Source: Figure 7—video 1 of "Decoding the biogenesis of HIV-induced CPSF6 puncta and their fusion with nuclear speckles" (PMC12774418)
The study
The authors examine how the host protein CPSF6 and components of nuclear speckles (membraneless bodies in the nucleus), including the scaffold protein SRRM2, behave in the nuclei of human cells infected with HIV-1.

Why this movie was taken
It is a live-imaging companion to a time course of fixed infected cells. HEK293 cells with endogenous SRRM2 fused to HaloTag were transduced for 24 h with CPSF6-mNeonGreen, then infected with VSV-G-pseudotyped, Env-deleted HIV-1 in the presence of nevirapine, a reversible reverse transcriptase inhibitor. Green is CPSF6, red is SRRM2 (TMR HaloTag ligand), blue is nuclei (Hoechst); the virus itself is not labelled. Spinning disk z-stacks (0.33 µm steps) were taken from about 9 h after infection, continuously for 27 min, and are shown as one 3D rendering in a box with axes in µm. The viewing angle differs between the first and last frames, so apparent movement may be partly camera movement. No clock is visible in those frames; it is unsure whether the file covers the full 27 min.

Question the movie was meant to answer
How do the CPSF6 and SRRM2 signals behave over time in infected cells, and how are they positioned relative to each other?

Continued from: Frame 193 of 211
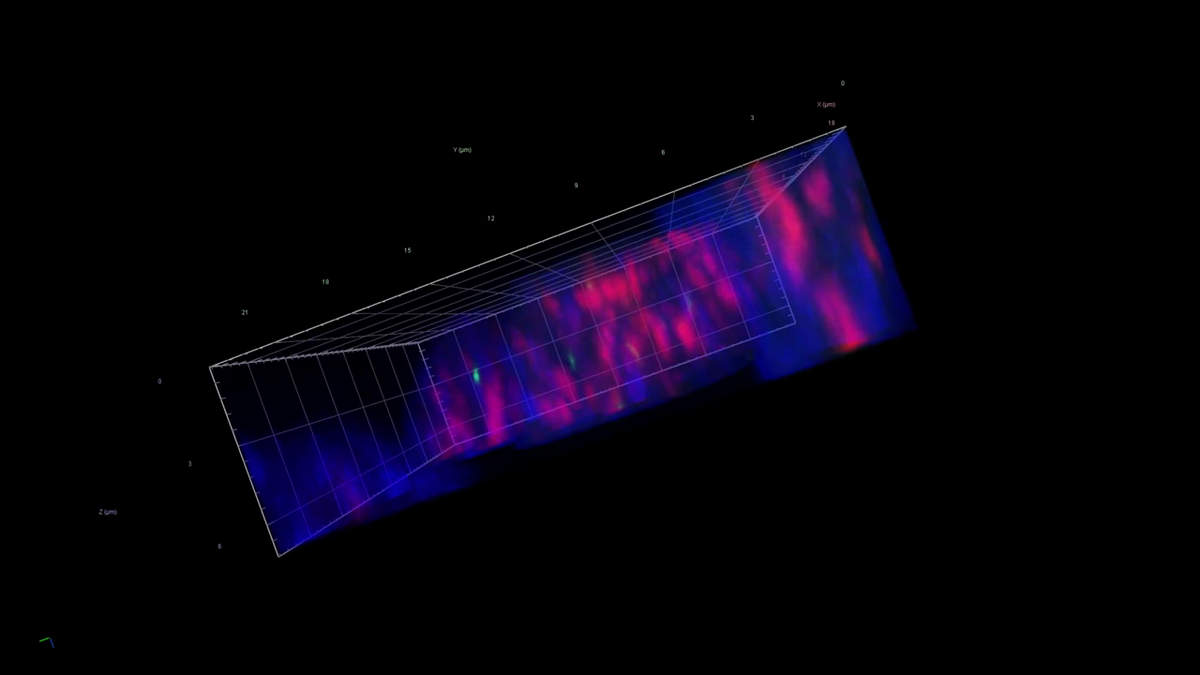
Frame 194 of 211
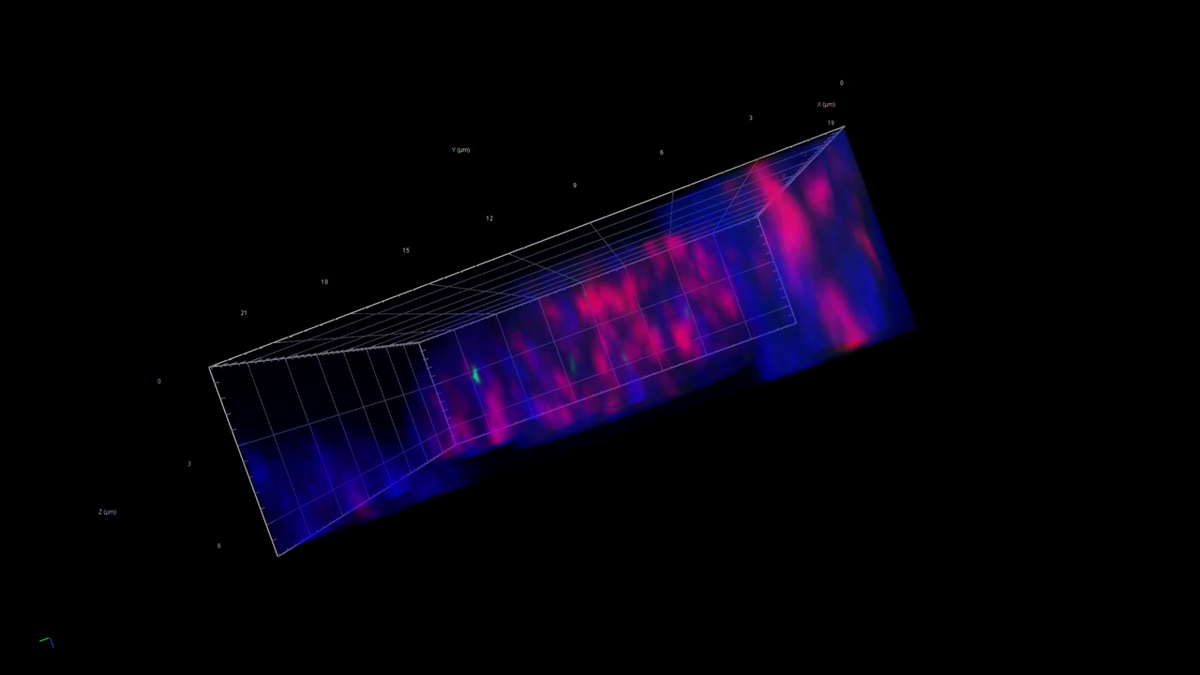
The system has reached its seventh time point, on the spacing predicted earlier, and CPSF6 signal weakens again in most places while the speckles stay bright. In the neighbouring nucleus, the faint CPSF6 remnant can no longer be seen at the lower end of its SRRM2 domain. SRRM2 domains there shift by nearly half a micrometre toward that face, so the remnant probably drifted out of the volume, although dispersal is possible. The focus at the large speckle's rim loses another third well inside the volume, and the slender outlying body dims for the first time in several samplings. The diffuse pool falls by about the same fraction, which favours mNeonGreen bleaching over a shared exit, without excluding CPSF6 release.

The body among the SRRM2 domains shrinks from a streak overlapping SRRM2 to a small point in a gap beside it. SRRM2 outlines change around it, so local jostling probably loosened an apposition that was never firmly shown. The large body becomes less regular but barely moves and this time keeps its signal, still separate from the adjacent speckle. No docking or fusion is seen.

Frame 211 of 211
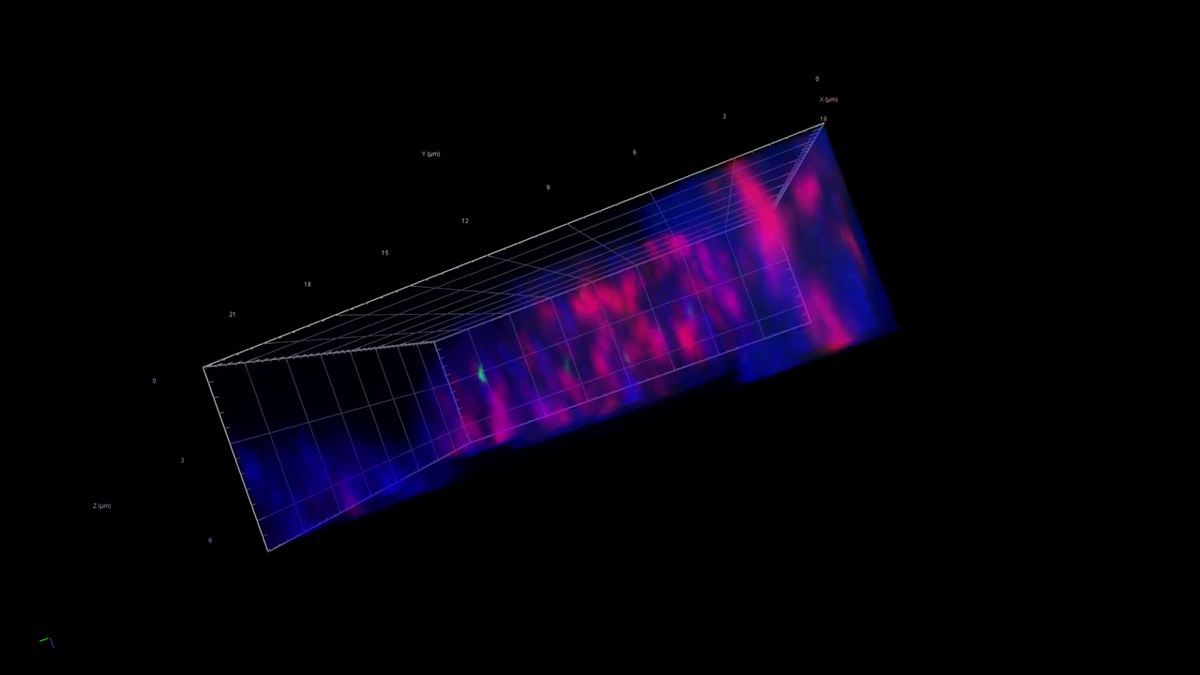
The CPSF6 bodies and SRRM2 speckles did not visibly reorganise. Each keeps its shape and brightness as the view turns smoothly, so the movie probably ends on its seventh time point. The slender outlying body draws slightly farther in view from both the SRRM2 cluster and the small body near it, which again supports separate depths. The large body still leaves a gap to the adjacent speckle's upper tip.

Over the whole sequence, CPSF6 bodies shift locally and change outline but are not seen to dock, enter a speckle or clearly fuse. The large body travels along the depth axis by roughly 2.5 µm, of which about 1 µm exceeds the drift of the adjacent speckle, so it comes level with that speckle's tip yet stays apart. One slender body kept its SRRM2 domain until its signal was lost. Separate and speckle-associated bodies therefore coexist for at least these samples, so any transition is probably slow, rare or already past. With sparse sampling, fading CPSF6 and unlabelled virus, the movie cannot tell whether separate bodies are precursors that join speckles later, or whether each contains capsids.

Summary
CPSF6, normally spread through the nucleoplasm, is gathered into discrete bodies in at least two nuclei from the first frame, about 9 h after infection. In other work, incoming capsids recruit CPSF6 and reach speckles, whose scaffold includes SRRM2, and CPSF6 puncta form without reverse transcription [PMC7360574, PMC11125723]. The virus is unlabelled here, so capsid-driven assembly is probable but not shown.

The movie holds seven time points, changing at frames 19, 54, 89, 124, 159 and 194, while the view turns between them. If it spans the full 27 min, they are about 4–4.5 min apart. The large body changes outline repeatedly and moves along the depth axis, most at frame 124 (about 1 µm, half of it shared with the adjacent speckle). In the neighbouring nucleus, one body rises and falls back (19, 54), a small body shifts sideways (124), and a pair at an SRRM2 domain becomes one slender body by 89, fades from 124 and is gone by 194. Both nuclei drift slowly the same way. Diffuse CPSF6 loses about a quarter of its signal at each step while SRRM2 stays bright, which fits bleaching.

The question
The movie answers this partly. CPSF6 bodies take varied positions: some lie apart from SRRM2 and others touch or overlap it, even within one nucleus. The large body is separate throughout (frames 1, 54, 123, 186, 211), although it moves about 1 µm relative to the adjacent speckle and ends level with its tip. The best candidate for apposition keeps its SRRM2 domain from frame 1 until its signal weakens after 124. Several other overlaps loosened as the view turned, so they were probably projections. Bodies shift locally, but no docking, entry into a speckle or clear fusion is seen here. In the companion movie of another nucleus, a CPSF6 focus that starts beside SRRM2 later appears to touch or overlap it, so joining may occur in some cells. Sparse sampling, poor axial resolution, fading CPSF6 and few cells leave this open for the separate bodies here.

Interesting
1. The nucleus with the largest body has almost no diffuse CPSF6, while its neighbour has a clear pool and smaller bodies (frame 1). Assembly could drain the free pool. Confidence is low with so few cells; low expression is an alternative. Total and diffuse CPSF6 could be measured across many cells, with uninfected and capsid-binding-mutant controls.

2. Faint puncta between the large body and a speckle nearly vanish at frame 19, but a fainter chain is seen in the same gap at 89–123. They may be small assemblies that persist or re-form there, so coalescence into the large body is not supported. Confidence is moderate that the chain returns, low on its identity. Faster imaging with labelled capsids would test it.

3. Bodies do not fade alike. The large body loses about 30% of its signal at each of frames 89, 124 and 159, much like the diffuse pool, while the slender outlying body keeps its signal until 194. If bleaching is general, that small body may be gaining CPSF6; changing depth is an alternative. Confidence is low, with one body. FRAP by body size, or low-dose imaging with a photostable CPSF6 tag, would separate these.

